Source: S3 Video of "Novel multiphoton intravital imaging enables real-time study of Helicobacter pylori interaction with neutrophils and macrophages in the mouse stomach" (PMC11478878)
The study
The authors open the stomach of living, anaesthetised mice, hold the inner gastric mucosa under a suction-ring window, and film immune cells by multiphoton microscopy with live drift correction (VivoFollow). They compare uninfected mice with mice infected with H. pylori for 24 h or 6 weeks.

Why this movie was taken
It is the 24 h (acute) infection condition, used for tracking neutrophils. The mouse is LysM-eGFP; the paper reads green cells as neutrophils (LysM reporters can also mark other myeloid cells). Red is RFP-expressing H. pylori. Blue is second harmonic generation, which the caption says labels vessels; for another movie it is said to label crypts. Single panel. Live imaging used z-steps of 2-3 µm at 30-40 µm depth. Scale bar 20 µm. 60 frames; the printed clock runs 00:00 to 00:59, units not stated (probably h:min, but unsure).

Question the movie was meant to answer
At 24 h of infection, how many neutrophils are in the gastric mucosa, where are they, and how do they move?

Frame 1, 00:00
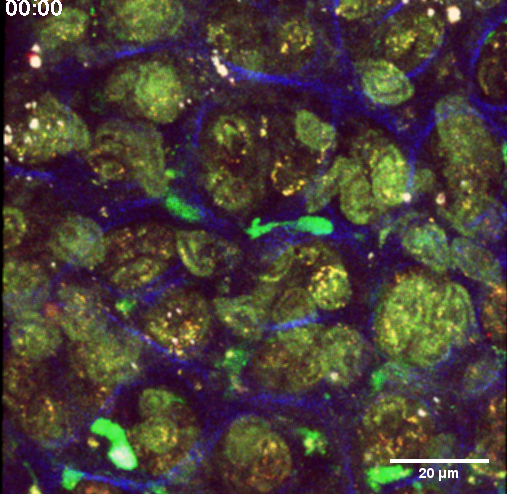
The gastric mucosa is filmed here in cross-section: glands of epithelial cells packed side by side, separated by thin strands of lamina propria that carry capillaries and matrix. The second harmonic signal traces these strands. Its usual source is fibrillar collagen, so it probably marks the sheaths around vessels and glands rather than blood itself. The rounded, granular epithelial cells glow weakly, most likely from autofluorescence, although some epithelial lysozyme-reporter expression is possible.

In other tissues, neutrophils leave the blood in response to chemokines and crawl by pushing out an actin-rich front and contracting the rear. Here the experiment asks how many have arrived 24 h after *H. pylori* infection, and whether they patrol, pause or gather.

At the start, neutrophils are sparse: about four bright LysM-eGFP cells, plus smaller fragments that may be cells cut by the optical plane. Most lie in or beside the strands between glands. One is stretched about 17 µm along a strand, its compact body joined by a thin neck to a forked end, a shape that suggests migration, though one frame cannot show which end leads. Whether it is inside a vessel is unclear. Only a few spots look like RFP bacteria; granules bright in every channel are probably autofluorescent.

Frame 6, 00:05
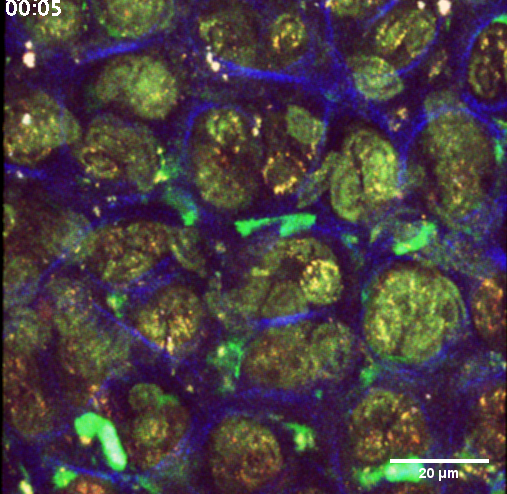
Most neutrophils are reshaping in place, but one already crawls between the glands. Set against the neighbouring glands, which shift together as residual tissue drift, the stretched neutrophil hardly advances: it keeps its neck and both ends while its compact body becomes more angular. Actin-driven protrusion without net traction could produce this, so which end leads is still unresolved.

The neutrophil near the scale bar moves about 5 µm along the gland border. Its front reaches out until 00:03, then its rear follows by 00:05, the order expected when an actin-rich front gains a hold before myosin pulls up the rear. A dimmer, granular LysM-eGFP strip stays where the body had been. It could be a stretched tail or a second, stationary myeloid cell that the neutrophil was covering.

Another bright LysM-eGFP cell appears beside the large gland by 00:02 and then elongates to roughly 10 µm. It brightens on the spot with no visible approach, so it probably rose from another depth, though a small focal change could also reveal it. A neutrophil in the strand on the opposite side dims, then reappears curved. There is no clustering, and no clear contact with RFP bacteria.

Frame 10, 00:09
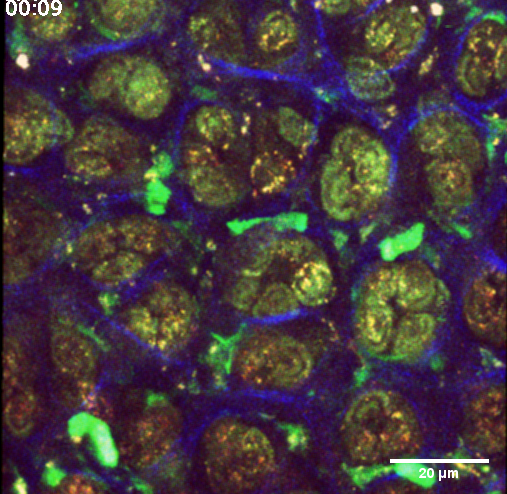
Most neutrophils are still changing shape rather than migrating, consistent with cells confined between glands and flexing against their surroundings. Measured against its gland, the stretched neutrophil shortens from about 16 to 14 µm as its compact body tilts, then straightens by 00:09 in nearly the same place. That reversal suggests actomyosin contraction and relaxation without steady traction.

The neutrophil near the scale bar is the exception. Its bright body moves another 3-4 µm along the gland border, about 8-9 µm from its starting place, and keeps a similar area. The dim, granular strip behind it neither shortens nor follows, as a retracting tail should. It is therefore more likely a separate, stationary LysM-eGFP cell that the neutrophil is leaving, although a thin bridge still joins the two.

In the opposite strand, the dim curved cell fades and a bright two-lobed one appears by 00:08. The cell may have rounded up, or another risen from depth. Glands show new internal profiles by 00:09, so a depth change could explain part of this brightening.

A branched, stationary LysM-eGFP cell may be a resident macrophage rather than a neutrophil.

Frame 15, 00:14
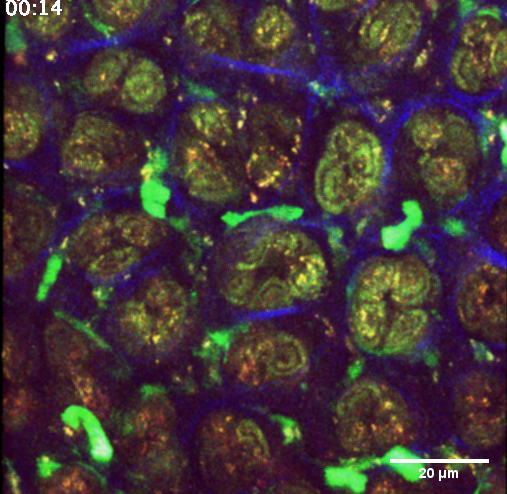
The neutrophils hold their places but now make more distinct protrusions. The one beside the large gland keeps its length until 00:12, then reaches into the strand between glands; by 00:14 a rounded front sits beyond a narrow waist, about 3-4 µm ahead once tissue drift is removed, while its body stays at the gland. That probably reflects actin-driven extension through a tight gap, with the rear yet to follow.

A rod-shaped neutrophil about 10 µm long appears in a previously empty strand between 00:13 and 00:14. It could have crawled up from depth, moved quickly along the strand, or arrived in a capillary; one frame cannot separate these.

Near the scale bar, the neutrophil that crawled along the gland border has stopped. At 00:12 a clear gap separates it from the dim granular cell behind it, which supports two cells. A further bright neutrophil enters beside that dim cell at 00:11, disappears, and returns larger by 00:14, partly cut by the field edge. The possible macrophage keeps its centre still while its branches brighten and fade, though small depth shifts contribute.

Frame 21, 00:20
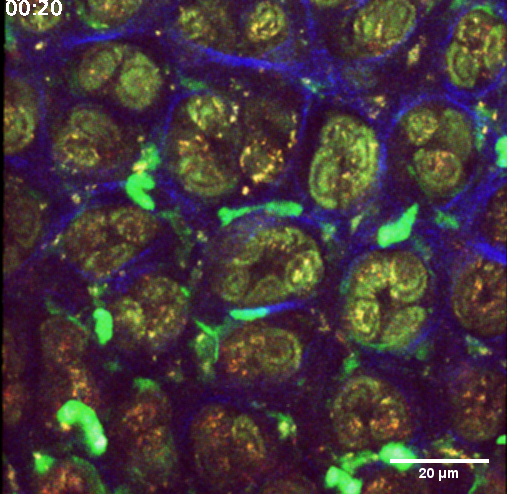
One neutrophil now migrates along a gland edge, with the longest displacement so far between neighbouring frames. A rounded LysM-eGFP cell appears beside a gland at 00:16, holds still until 00:17, then elongates from about 5 to 7 µm and moves roughly 8 µm by 00:20, its steps lengthening from under 1 to about 4 µm. The pause and stretch along its path suggest polarisation before it gains traction. The earlier rod-shaped cell turns and splays at 00:15, then vanishes; whether it is this same cell is unclear, as it would have covered about 20 µm in one frame.

Another neutrophil appears by 00:19 and lies flat by 00:20 against the second harmonic strand on the far side of the gland bordered by the stretched neutrophil, perhaps sliding through a narrow perivascular space or capillary.

The others remain in place. One rounds by 00:17, then sends out competing lobes. The waisted neutrophil's rear never followed: its waist fills and its front tapers, so that extension was probing rather than a step.

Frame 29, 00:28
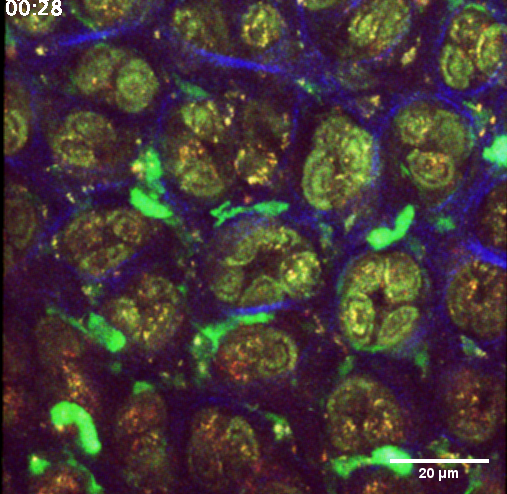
The crawling neutrophil now reverses, which fits local searching better than a steady journey. It splays at 00:21, rounds up while moving roughly 7 µm away from its gland by 00:24, then elongates and comes back about 9 µm by 00:28, to within a few micrometres of where it was at 00:20. The stretching before the return suggests it repolarised, probably building a new actin-rich front. Its centre dims at 00:27 while its ends stay brighter, so part of the body may lie outside the plane.

The flat neutrophil barely advances along its second harmonic strand, making transport by flowing blood unlikely. The branched LysM-eGFP cell beside it shows a thicker process, and the two signals meet; this could be contact, overlap in depth, or one cell's extension.

Elsewhere, neutrophils anchored between glands keep remodelling: one becomes lobed at 00:23, curls, then straightens along its strand by 00:28, and the hooked neutrophil in the lower strand bends into an arch at 00:24-00:25 before reopening. At the field margin a bright neutrophil comes further into view, partly because the tissue drifts inward. No gathering or clear response to RFP bacteria is visible.

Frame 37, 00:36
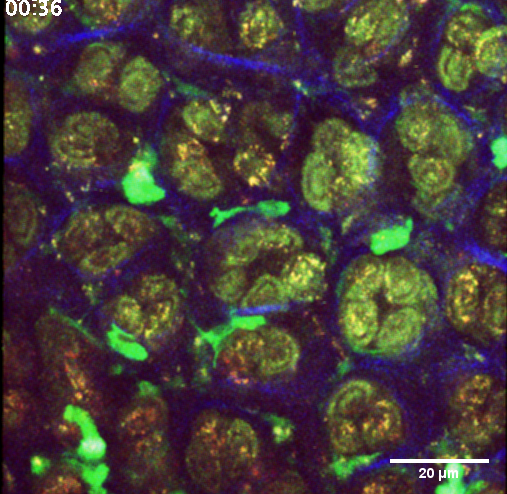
A second neutrophil now joins one anchored between glands, while the crawling neutrophil keeps shuttling. In the narrow strand a small bright body appears about 6 µm from the anchored cell at 00:30, lies beside it at 00:31 and overlaps it from 00:32, leaving one compact mass by 00:36. It probably climbed in from depth, as a faint veil marks the spot just before, although an out-of-plane lobe of the first cell is possible.

The crawling neutrophil repeats its out-and-back search: it dims at 00:29, reappears and by 00:31 is a compact rod roughly 8 µm further along the gland margin, pauses there until 00:33 against a second harmonic strand, then draws back about 5 µm and curls by 00:36. It probably repolarises at each turn and uses the matrix along the gland as a track, though the dimming suggests it also changes depth.

Near the scale bar, the bright neutrophil leaves the dim cell between 00:33 and 00:35, and a bright cell appears about 12 µm away. The dim cell stays behind, which strengthens the two-cell reading, but the new cell could instead have risen from depth.

The hooked neutrophil straightens and abuts another LysM-eGFP signal at 00:36. The flat neutrophil and branched signal stay joined, and no cluster forms.

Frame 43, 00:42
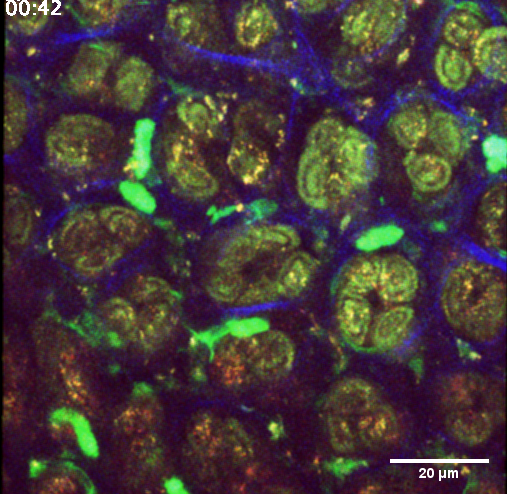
The two neutrophils that merged between glands separate again, so the compact mass was probably both cells overlapping in a narrow strand. A knob pushes out from 00:37, forms a bridged lobe by 00:38 and stands apart at 00:39. The bodies touch again at 00:40-00:41, then separate by 00:42 as a rod about 12 µm long and an oval about 8-9 µm long. Division is unlikely because mature neutrophils are post-mitotic; overlapping cells sliding past each other fits better.

The crawling neutrophil uncurls into a compact body pressed to its second harmonic strand at 00:39, then fades from 00:40 to a dim, patchy patch by 00:42. It probably moved in depth, although changing gland profiles at 00:40 show that the plane shifted too, which could also explain the forked cell's dimmer body. A thin, branching LysM-eGFP process alongside stays in place, so it probably belongs to a resident myeloid cell.

The flat neutrophil becomes a distinct oval against its dimmer branched neighbour, favouring two cells in contact. The hooked neutrophil keeps its place after the adjoining signal disappears by 00:37, so that signal was probably another cell.

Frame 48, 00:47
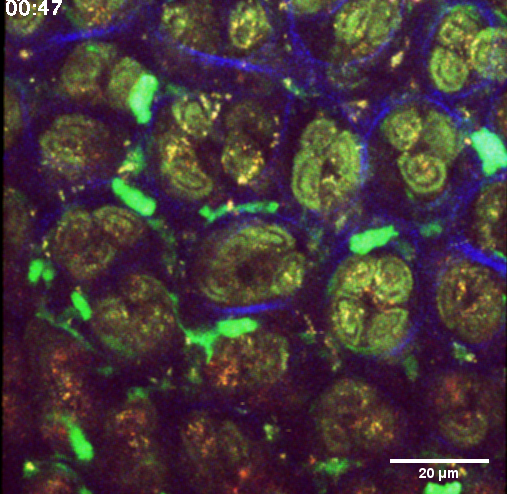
One neutrophil of the pair now migrates, leaving its partner behind, which confirms that the narrow strand held two cells. The rod advances roughly 10 µm to the margin of the next gland, fastest before 00:44 at about 3 µm per clock step, with front and rear moving together and its length only shortening from about 12 to 10 µm. That is crawling with traction, probably actin pushing in front while myosin retracts the rear. At this rate minutes per step are plausible, whereas seconds would imply an impossibly fast crawl. The partner bends toward it at 00:43, then straightens in place. A dim, granule-associated LysM-eGFP body between them stays put, so it is probably a separate cell.

Beside another gland, a small body appears at 00:43, enlarges, then becomes lobed, probably entering from depth; a short rod joins it at 00:47. The earlier crawling neutrophil is gone by 00:46. The hooked neutrophil fades from its bent end, probably because that part of the tissue is leaving the plane. Bright, broken streaks near the flat neutrophil at 00:43 only may be a cell carried past in a capillary faster than the scan. The flat cell and its branched neighbour hold position, and no cluster forms.

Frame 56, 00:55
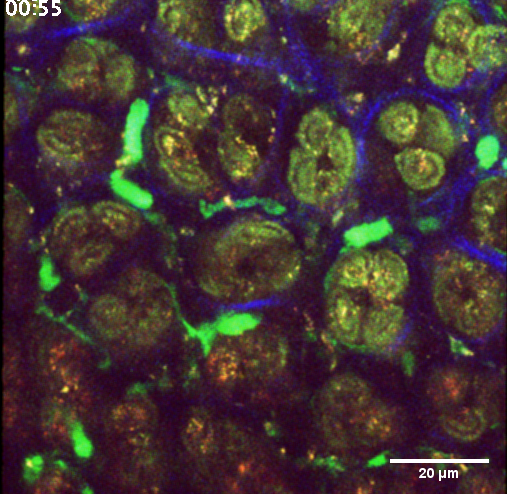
The crawling neutrophil from the pair now reverses and returns to its partner, making its earlier trip one leg of a local search. It pauses beside the gland until 00:50, shortening to about 9 µm, then stretches to roughly 13 µm by 00:55. Its leading end advances farther than its rear, though both move. This fits repolarisation, with new actin growth at the former rear and myosin pulling the body along. The front reaches the dim, granule-associated body, while the partner stays anchored and tilts its near end toward it. The return could reflect a local cue or simply a confined path between glands; contact is not certain.

Elsewhere, the lobed neutrophil beside its gland elongates, bends by 00:54 and shifts slightly, while a small neighbour vanishes by 00:48, probably leaving the plane. Another neutrophil contracts from an angular shape to a compact oval by 00:54-00:55. The flat cell and its branched neighbour stay put. Two cells drawing near are not a swarm, and no clear bacterial target is visible.

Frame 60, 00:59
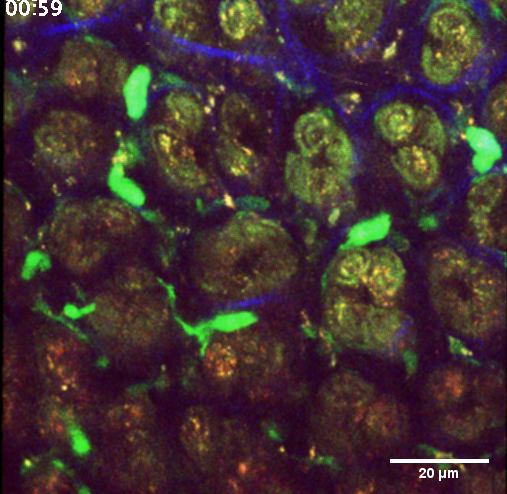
The shuttling neutrophil repolarises again and leaves its partner, so its approach did not become a stable pairing. It barely moves at 00:56, the end facing its partner drawing in by only about 1 µm. Both ends then advance together by 3-4 µm at 00:57 and the cell slows, having moved some 7-8 µm back along the strand between glands. The pause before the turn suggests its old front lost its hold before the opposite end gained traction. Its departure exposes the dim, granule-associated body, which stays put, supporting a separate cell. The anchored partner bends a narrow tip to meet it by 00:59.

Elsewhere, a neutrophil in the lower corner swells into view, curls at 00:58 and vanishes, probably crossing the plane. Another, seen only at 00:56, was either fast or carried by blood. Near the lobed neutrophil a dim arm appears at 00:58 and a short, bright rod at 00:59, either a new cell or its own extension. The recently compact neutrophil spreads again. The forked cell fades to faint fragments from 00:57; changing gland profiles show that depth contributes to such losses.

Neutrophils end scattered between glands, mostly probing or shuttling, without swarming or evident bacterial contact.

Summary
Neutrophils enter the lamina propria between gastric glands and crawl there, probably by pushing an actin-rich front and contracting the rear. Here they mostly probe and search locally. About four bright LysM-eGFP cells are present at 00:00 and seven or eight from 00:14, with a similar number at 00:47 and 00:59. Gland profiles change over the early interval, so recruitment and a shift in depth cannot be separated.

One neutrophil near the scale bar crawls 8-9 µm along a gland border (00:00-00:09), stops beside a dim stationary cell, and leaves by 00:35. Another crawls about 8 µm along a gland edge (00:16-00:20), then reverses repeatedly until it fades near 00:40. A second cell joins an anchored neutrophil at 00:30-00:32, and two separate by 00:42. One then advances about 10 µm by 00:47, returns by 00:55 and leaves again by 00:59, while its partner stays anchored. A flat neutrophil stays beside a branched LysM-eGFP cell from 00:20 to 00:59. The hooked cell fades after 00:40 and the forked cell is only faint fragments by 00:59. No swarm forms.

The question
The movie answers this partly. Location is clearest: neutrophils lie scattered between glands, beside second harmonic strands (00:14, 00:28, 00:47, 00:59), although whether some are inside capillaries is unresolved. Their number is roughly four to ten bright cells per 100 × 100 µm field, but depth changes, clipped cells and other LysM-positive myeloid cells make this approximate. Most remodel in place, while a few shuttle 7-10 µm and reverse (00:16-00:36, 00:42-00:59). The fastest sustained leg is about 3 µm per clock step (00:18-00:21). The study's drift movie uses the same clock format and its caption speaks of 40 minutes, so a step is probably one minute. That is slow beside the roughly 8 µm/min of neutrophils homing to infected footpad [PMC2645696].

The companion movies allow only rough comparison. Bright cells in the 6-week movie typically shift about twice as far per step and turn over more, which agrees with its caption, but fewer are visible there. The uninfected movie shows far fewer Ly6G-labelled cells per area, but its label and scale differ. With single fields, neither abundance nor motion can be firmly attributed to infection.

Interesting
1. The flat neutrophil and branched LysM-eGFP cell, perhaps a macrophage, stay joined from about 00:28 to 00:59, and the branched cell extends a long process along a gland. Dim, stationary LysM-eGFP cells also sit where other neutrophils stop or turn. These could be retention or signalling contacts. I am moderately sure they are separate cells and unsure they touch. Two-colour Ly6G and CX3CR1 or F4/80 labelling in thin z-stacks would test it.

2. Mobile neutrophils reverse along gland margins. Confinement by matrix or a local attractant could cause this. So could crawling inside capillaries, since neutrophils move randomly back and forth within skin capillaries near *Staphylococcus aureus* [PMC4192594]. I am fairly sure of the reversals and unsure of the cause. Three-dimensional tracking with vessel dye, compared with uninfected mice and with integrin or chemokine-receptor blockade, would help.

3. Gland epithelial cells contain curved, whorled profiles that change over time. They might be parietal-cell canaliculi remodelling, but a shifting plane is at least as likely, so my confidence is low. H+/K+-ATPase staining, and stable-plane stacks with or without an acid-secretion stimulus, would distinguish these.

